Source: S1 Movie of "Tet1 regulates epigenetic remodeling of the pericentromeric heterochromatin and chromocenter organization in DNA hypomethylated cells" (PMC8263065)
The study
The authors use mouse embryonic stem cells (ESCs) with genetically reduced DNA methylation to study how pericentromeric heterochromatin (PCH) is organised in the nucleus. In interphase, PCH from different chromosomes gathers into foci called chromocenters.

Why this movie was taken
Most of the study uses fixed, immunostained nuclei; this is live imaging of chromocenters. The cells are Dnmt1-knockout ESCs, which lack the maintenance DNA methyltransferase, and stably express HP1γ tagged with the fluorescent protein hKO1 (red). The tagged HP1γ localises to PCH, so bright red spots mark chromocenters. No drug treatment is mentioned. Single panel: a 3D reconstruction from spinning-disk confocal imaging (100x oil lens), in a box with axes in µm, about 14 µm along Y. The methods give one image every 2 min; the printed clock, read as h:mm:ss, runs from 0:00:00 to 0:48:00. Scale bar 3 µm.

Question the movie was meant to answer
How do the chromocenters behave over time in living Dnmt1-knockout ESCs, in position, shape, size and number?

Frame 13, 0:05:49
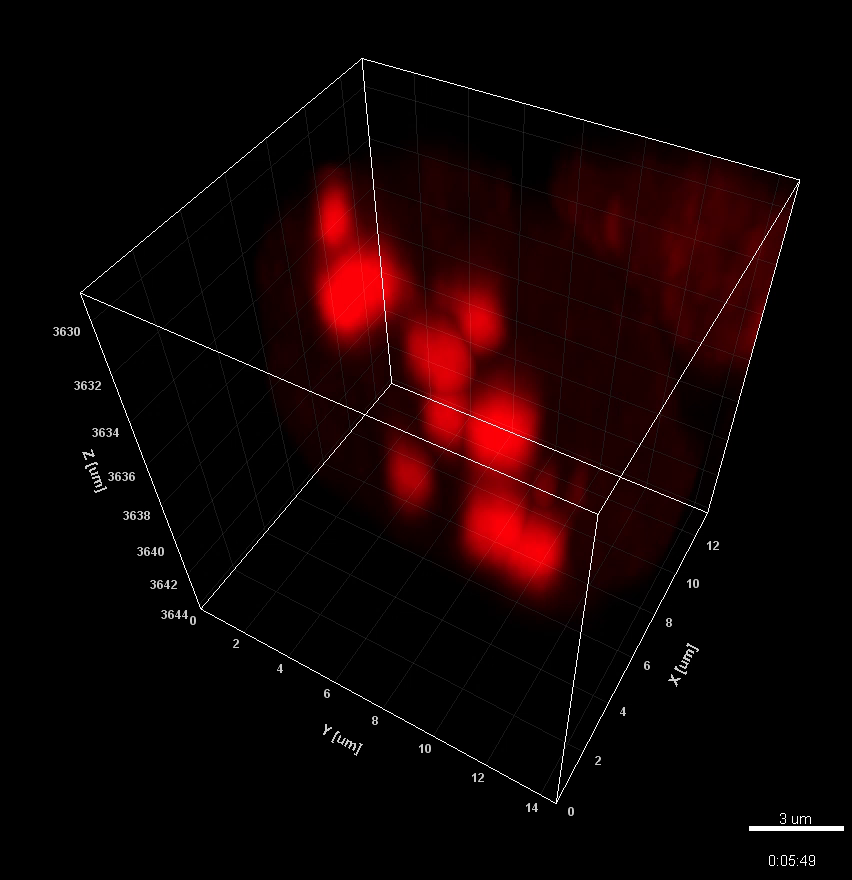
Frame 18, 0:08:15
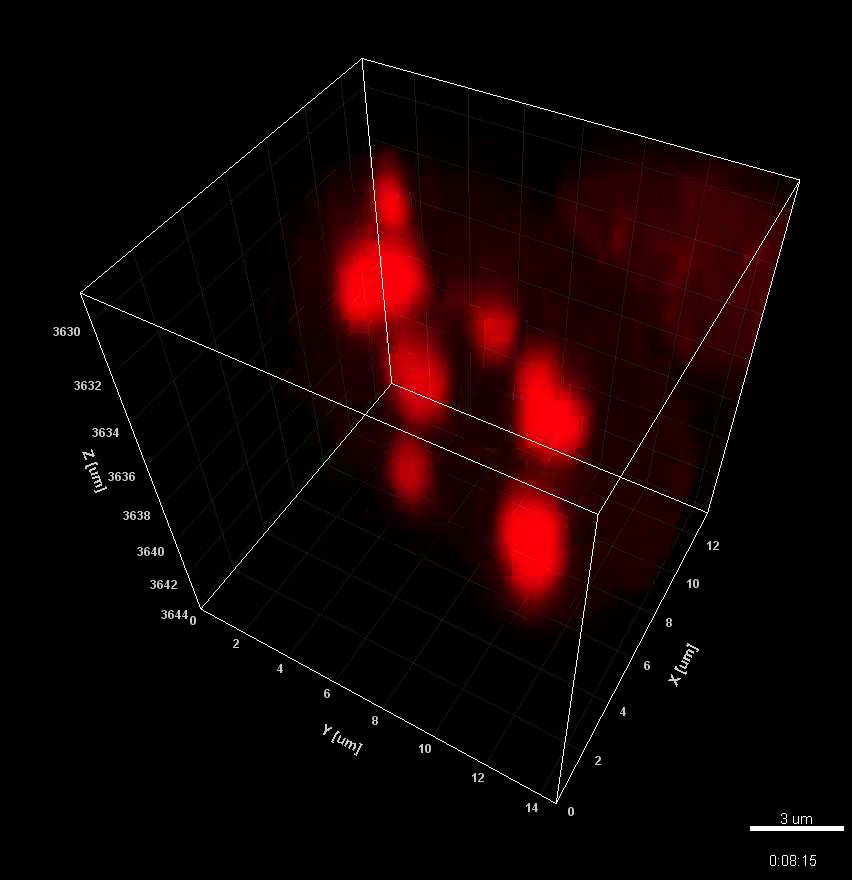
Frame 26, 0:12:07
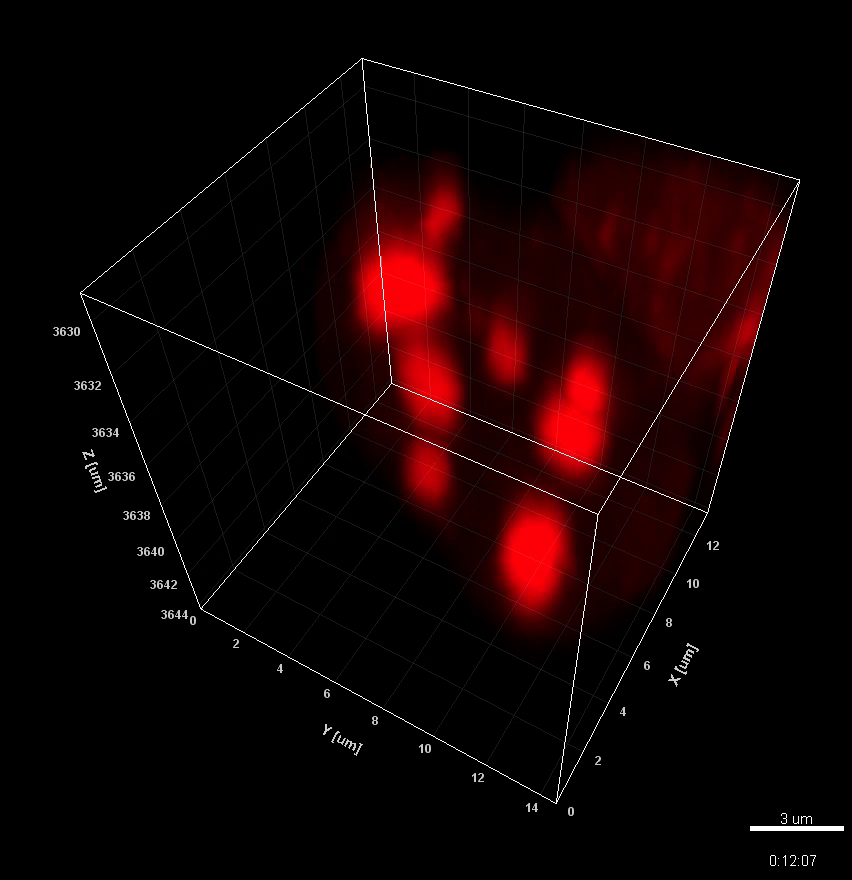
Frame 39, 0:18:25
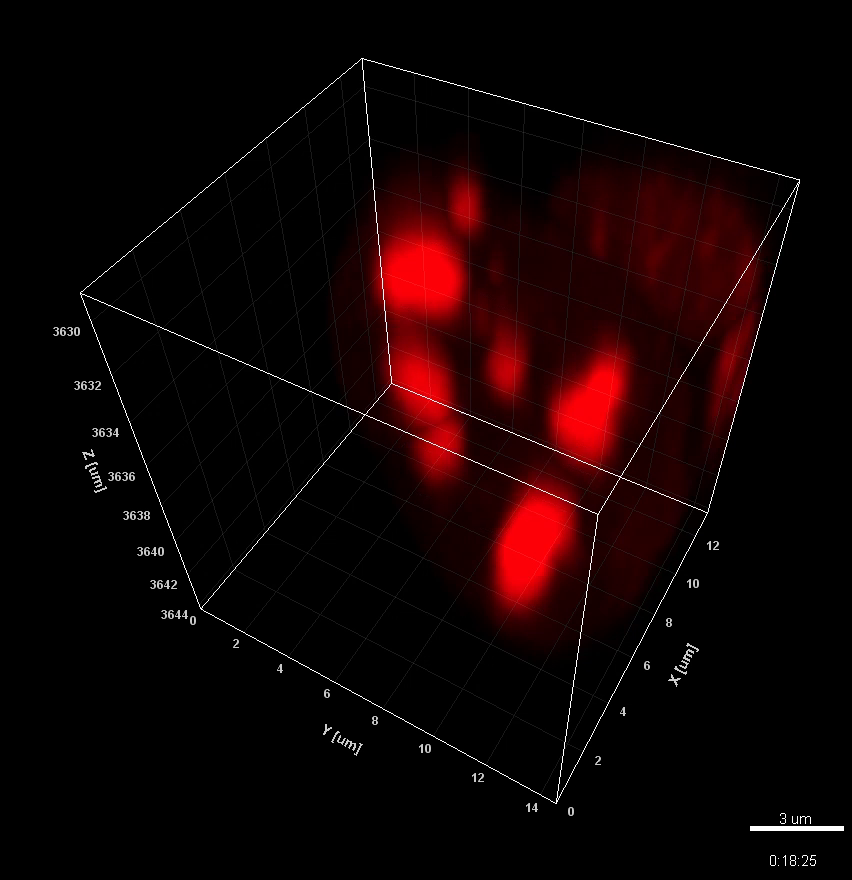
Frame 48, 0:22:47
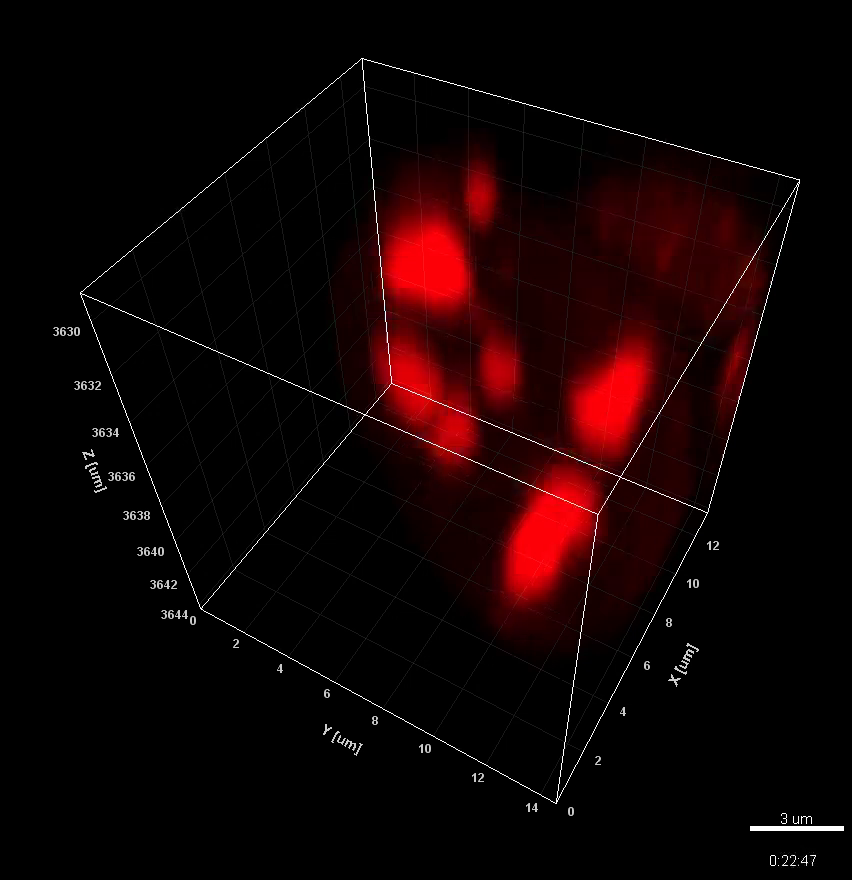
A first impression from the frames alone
One chromocenter pair seems to draw together and stay united while the rest of the nucleus keeps its spacing. Seen: the dim focus reaches the bright one by about frame 12-18. A dividing line is visible at frames 26-32 and gone from frame 34. The tapered body shortens by frames 59-72, then leaves as one body at frames 85-88 without reopening. From the notes: rigid turning should have shown the members about 2 µm or more apart at about 0:30-0:40. Inference: this is the only candidate for true coalescence of HP1γ-coated satellite arrays, and it takes tens of minutes, slower than a simple low-viscosity droplet would round up. Saturation at the moment of merging and axial blur keep it unproven, and the broad top of the body at frames 68-74 could hide a residual second member.

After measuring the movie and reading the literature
Two heterochromatin spots probably merge as nucleus turns
In one pair in one nucleus, two clumps of packed chromatin about 2.4 µm apart touch and then fail to separate again when the turning of the nucleus should have shown them apart, so they probably merged; this is the same fusion event that the source paper shows in its Fig 4A.

The question was whether two chromocenters in a living Dnmt1-knockout stem cell become one, or only line up as the nucleus turns. The claim needs raw stacks, a rotation-corrected distance, conserved material and a repeat. Raw stacks and a repeat are unavailable: this is 1 pair in 1 nucleus. The conserved-material test could be run only on the rendering and came out unsupportive: the body covers 5.4 µm² at frames 61-65, matching the two foci together, but 3.0-3.4 µm² at most late frames, no larger than the bright focus alone. Depth-dependent dimming confounds it.

The rotation test could be run. I recovered the rendering camera from the drawn box and fitted a rigid turning nucleus to seven other foci, with residuals of 3-10 px. From the first four volumes the pair is about 2.4 µm apart and should appear 61-76 px apart at frames 57-86. Instead the body narrows from 118 px to 64-65 px along that axis, and the neighbour's predicted site is nearly empty at frames 82-86. The body sits 0.85 µm toward the neighbour.

The same movie holds a counter-example. A lower pair looks fused at frames 20-57, then reopens when seen side-on. Fitting two blobs to both pairs, with saturation modelled, shows that the method under-reads overlapping pairs. The control recovers from 0.77 of 1.55 µm at frame 36 to 2.20 of 2.19 µm at frame 86; the tested pair goes from 1.49 of 1.50 to 0.73 of 1.92.

This corrects the timing. The loss of the dividing line at frame 34 is not merging: spacing is still rigid at frame 36. Shortening beyond the control's bias begins at about frames 53-61 (25-29 min), and a single blob suffices only by frame 86 (about 41 min). The steepest narrowing coincides with a 23° turn, so a slow rate is possible but not established.

I judge merging, or lasting tight apposition, likely (about 68%). Seen: one pair that touches and does not reopen. Untested: mixing, droplet physics, and any link to lost DNA methylation. The rest of the nucleus keeps its spacing roughly (median change 0.34 µm, maximum 0.84, over 21 pair distances).

The event is not new. The source paper's Fig 4A shows this same pair to 28 min as fusion, and chromocenter coalescence within minutes is reported in mouse stem cells with a satellite DNA label. What remains is the rotation check, the later frames and the warning from the reopening pair.

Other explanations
1. Rotation, overlap and axial blur only (about 9%). For: the lower pair does exactly this; the loss of the notch at f34-36 fits rigid spacing (1.49 against 1.50 µm at f36), and f41-49 is within the control's bias. Against: e-d1 fails to open at f61-86 while the control opens.
2. Two bodies turning locally and hidden along the line of sight or in axial blur (about 10%). For: a second component improves the fit through f78. Against: one blob suffices at f86, and the body stays single through later turning to f100.
3. d1 fades, or moves to another focus (about 13%). For: the late body is no larger than e alone. Against: d2, equally dim early, stays bright; area is conserved to f65 (5.4 against 4.8-5.1 µm²); the centre shifts toward d1.
Fusion and non-mixing apposition cannot be told apart with one label.

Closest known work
PMC8263065 (source, opened): same pair, same conclusion. Left as new: only the rotation check, the behaviour after 28 min and the reopening control pair.
PMC9209518 (opened): TALE-labelled major satellite in mouse ESCs; chromocenters separate and coalesce within minutes, about 45% of chromocenters per control cell in such events. Same kind of event with a DNA label and many trajectories; differs in not being the Dnmt1-KO line and in being described as rapid.
PMC7163299 (opened): fibroblast chromocenters resemble collapsed polymer globules, not HP1 droplets; bears on mechanism only.
PMC8613291 (opened): simulations in which chromatin hinders nucleolar coalescence; a different body.

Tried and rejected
Camera fit with Y,X,Z order failed (rms 34 px). The first rigid fit had the two lower foci swapped late (25-28 px residuals); relabelling f65-100 gave 5 and 10 px. A jitter test from two random starts landed in a worse optimum (cost 107 against 76.7) and was discarded; it too predicted wide separation. Extrapolating foci from four volumes with refitting was too loose by itself. The dim late focus at (609,456) is not at d1's rigid position. My earlier statement that shortening runs steadily from f36 was withdrawn: two-blob fits match rigid spacing at f36 and stay within the control's bias to about f49. Area and brightness as proof of conserved material failed.

